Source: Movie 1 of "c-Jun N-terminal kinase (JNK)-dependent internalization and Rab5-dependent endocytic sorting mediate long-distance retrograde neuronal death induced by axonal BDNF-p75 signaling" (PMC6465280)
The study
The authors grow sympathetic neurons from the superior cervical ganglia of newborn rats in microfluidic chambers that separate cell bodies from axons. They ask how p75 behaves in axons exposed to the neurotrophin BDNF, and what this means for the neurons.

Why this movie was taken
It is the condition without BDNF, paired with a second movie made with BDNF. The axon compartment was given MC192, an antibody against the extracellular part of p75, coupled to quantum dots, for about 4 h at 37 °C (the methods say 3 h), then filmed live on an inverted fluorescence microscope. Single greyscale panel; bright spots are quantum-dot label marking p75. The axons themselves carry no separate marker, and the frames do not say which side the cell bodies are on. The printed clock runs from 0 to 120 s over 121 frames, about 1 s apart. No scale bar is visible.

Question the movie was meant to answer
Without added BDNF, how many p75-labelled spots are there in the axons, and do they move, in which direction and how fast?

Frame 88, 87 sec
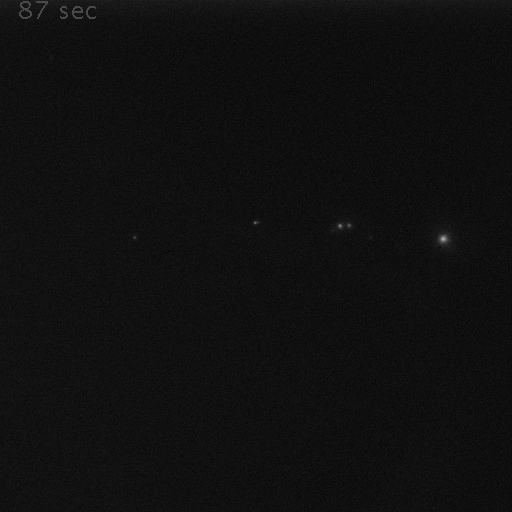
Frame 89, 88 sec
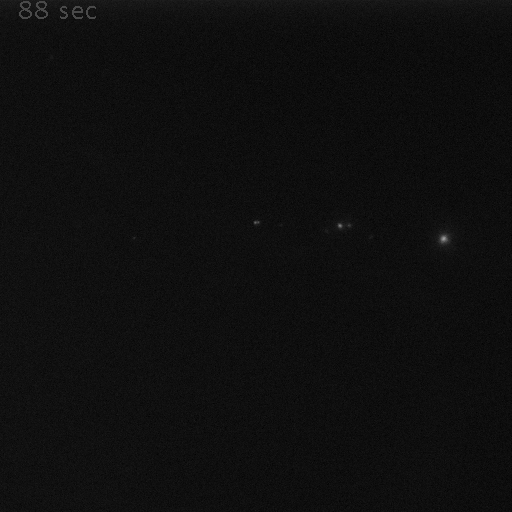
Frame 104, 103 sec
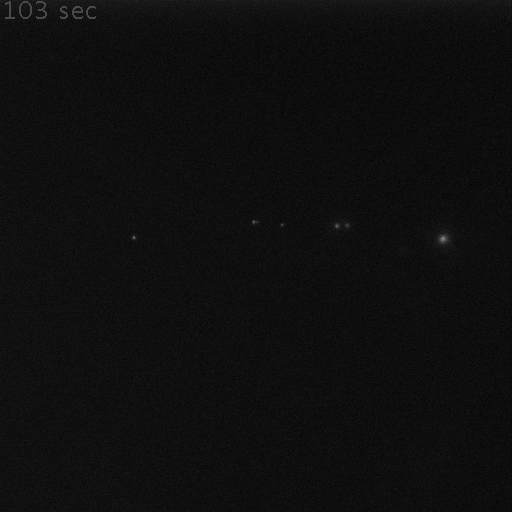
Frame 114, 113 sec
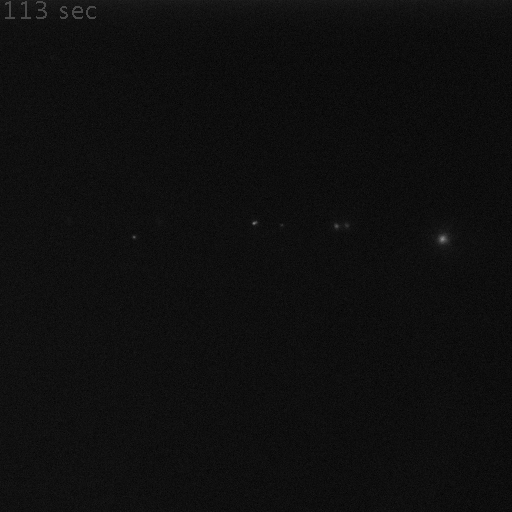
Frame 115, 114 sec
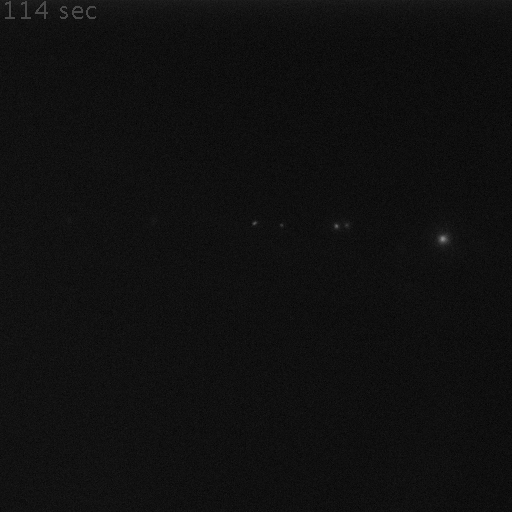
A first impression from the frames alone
The close pair begins to creep as the second carrier stalls and disappears beside it. Seen: the pair is nearly stationary from about 66 to 89 s. The faint second carrier passes it, hovers just beyond it at 85-93 s and is lost. From about 90 s both members shift in the carrier's direction, by roughly a quarter to a third of their gap by about 110 s, while the haloed cluster and the two-dot structure move less. Shared stage drift therefore does not explain all of it. Inference: the carrier may have docked onto or fused with the structure holding the pair, shared motors with it, or pulled on a tether. Coincidence, or local axon movement that also took the carrier out of focus, is the main alternative.

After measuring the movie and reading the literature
Parked p75 spot creeps after a carrier passes
In one movie of axons without added BDNF, one of two neighbouring parked p75 spots slid about 3.6 pixels in roughly 17 seconds, just after a faint moving carrier had passed it and faded, but whether the carrier caused the slide is untested.

The test that would show cause, repeated encounters along marked axons, cannot be run here. What is seen is one creep by one of two parked p75 spots, in one movie, near in time to a carrier's visit.

The leading spot, A, stays put from 66 to 91 s, steps back about 1.1 px, and slides to a new resting place 3.6 px away by about 108 s. The haloed cluster and the left-hand spot do not share this, so it is not stage drift, and a single moving spot fits better than two flickering fixed ones. With 112 µm in Fig. 1b taken as the full field (inference), that is about 0.8 µm at 0.04 µm/s, far slower than carriers at 1.5 µm/s.

The trailing spot, B, had been creeping the same way through most of the movie and keeps the same slope across 90 s. It dips near A's step and rebounds, as it does at other times. The first reader's 'both members' is therefore wrong.

The carrier passes 5-6 px from A at 83-84 s, hovers until 93 s and is lost. A gains no light afterwards, so fusion is unlikely. By the raw track A waits 7-8 s after closest approach and moves when the carrier is about 3 µm away; a ramp fit puts onset earlier, at 84-87 s, which is kinder to a causal link.

Other parked spots cut both ways. In favour of a pull, the left-hand spot and the spots at x=403 and x=371 also shifted 0.65 to 1.8 px in the carriers' direction around a pass. Against it, B did not change speed when passed; B and M made shifts of about 3 px with no carrier beside them; every spot lies on a slow leftward trend; and in Movie 2, 0 of 2 passed spots moved lastingly with the carrier, one swinging the opposite way. Passed spots may lie on different axons from the carriers.

The source paper scores spots as static or mobile; the passages, figures and supplement viewed do not discuss creep of static ones. The nearest print precedent is a stationary virus particle that moves when a p75 carrier arrives (PMC4148448); spontaneous resumption of parked quantum-dot cargo is also known (PMC9008462).

Verdict: a real, small creep of one spot, more likely coincident than caused by the carrier. Mechanism is untested and interest is low.

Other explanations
1. Carrier (or shared motors, tether, axon skeleton or membrane pull) moved A: about 25%. For: timing, direction, 8 s hover, and same-direction shifts at L, 403 and 371. Against: A flat for 7-8 s after closest approach by the raw track (the ramp fit's 84-87 s onset would lessen this objection); carrier 14-16 px away at the step; B passed without a speed change; Movie 2 shifts go the other way or are absent.
2. Local axon movement that also defocused the carrier: about 12%. For: spots broaden through the movie, several spots trend left. Against: no broadening step at 90 s, A's y unchanged, B on the same line does not step.
3. Fusion with A: about 3%. No flux gain, no residual shoulder; blinking leaves some room.
4. Blinking inside A mimicking motion: about 3%.
5. Stage drift: excluded.

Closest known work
PMC4148448 (passages opened; movie not watched): legend of Movie S9, a rabies particle in DRG axons stays stationary until p75 arrives and pauses again after p75 leaves. Same: a parked particle mobilised at a p75 carrier's visit. Differs: there the two meet; here parked label is p75, the creep is slow and begins when the carrier is already past.
PMC9008462 (passages opened): quantum-dot BDNF in DRG axons; some stationary dots resume transport, and pairs within 1 µm travel together. Covers spontaneous remobilisation.
PMC6823667 (review, passages opened): stationary cargo impedes moving cargo; retrograde vesicles locally stretch the axon membrane. It cites Che et al. 2016, PMC4695265, which could not be opened.
PMC5544698 (passages opened): bulk movement of docked organelles, tens of µm/h, much slower than 0.04 µm/s.
Left as new: only a sub-micrometre creep of one parked p75 spot seconds after a carrier's visit, cause unknown.

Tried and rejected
Stage drift (H, L). Blinking as apparent motion (fixed two-position fit). Fusion (flux before and after). Carrier residue ahead of A after 94 s (A-aligned average against its mirror side; the same measure finds the carrier at 85-93 s). Joint onset in A and B. Matching Fig. 1b to this pair. My first report called D's shift carrier-free and omitted L's and 403's shifts; both corrected after a check. Not possible: axon membrane marker, more fields, a chance-timing test with more than one event. Checks used the wrong rows and were redone in checks.

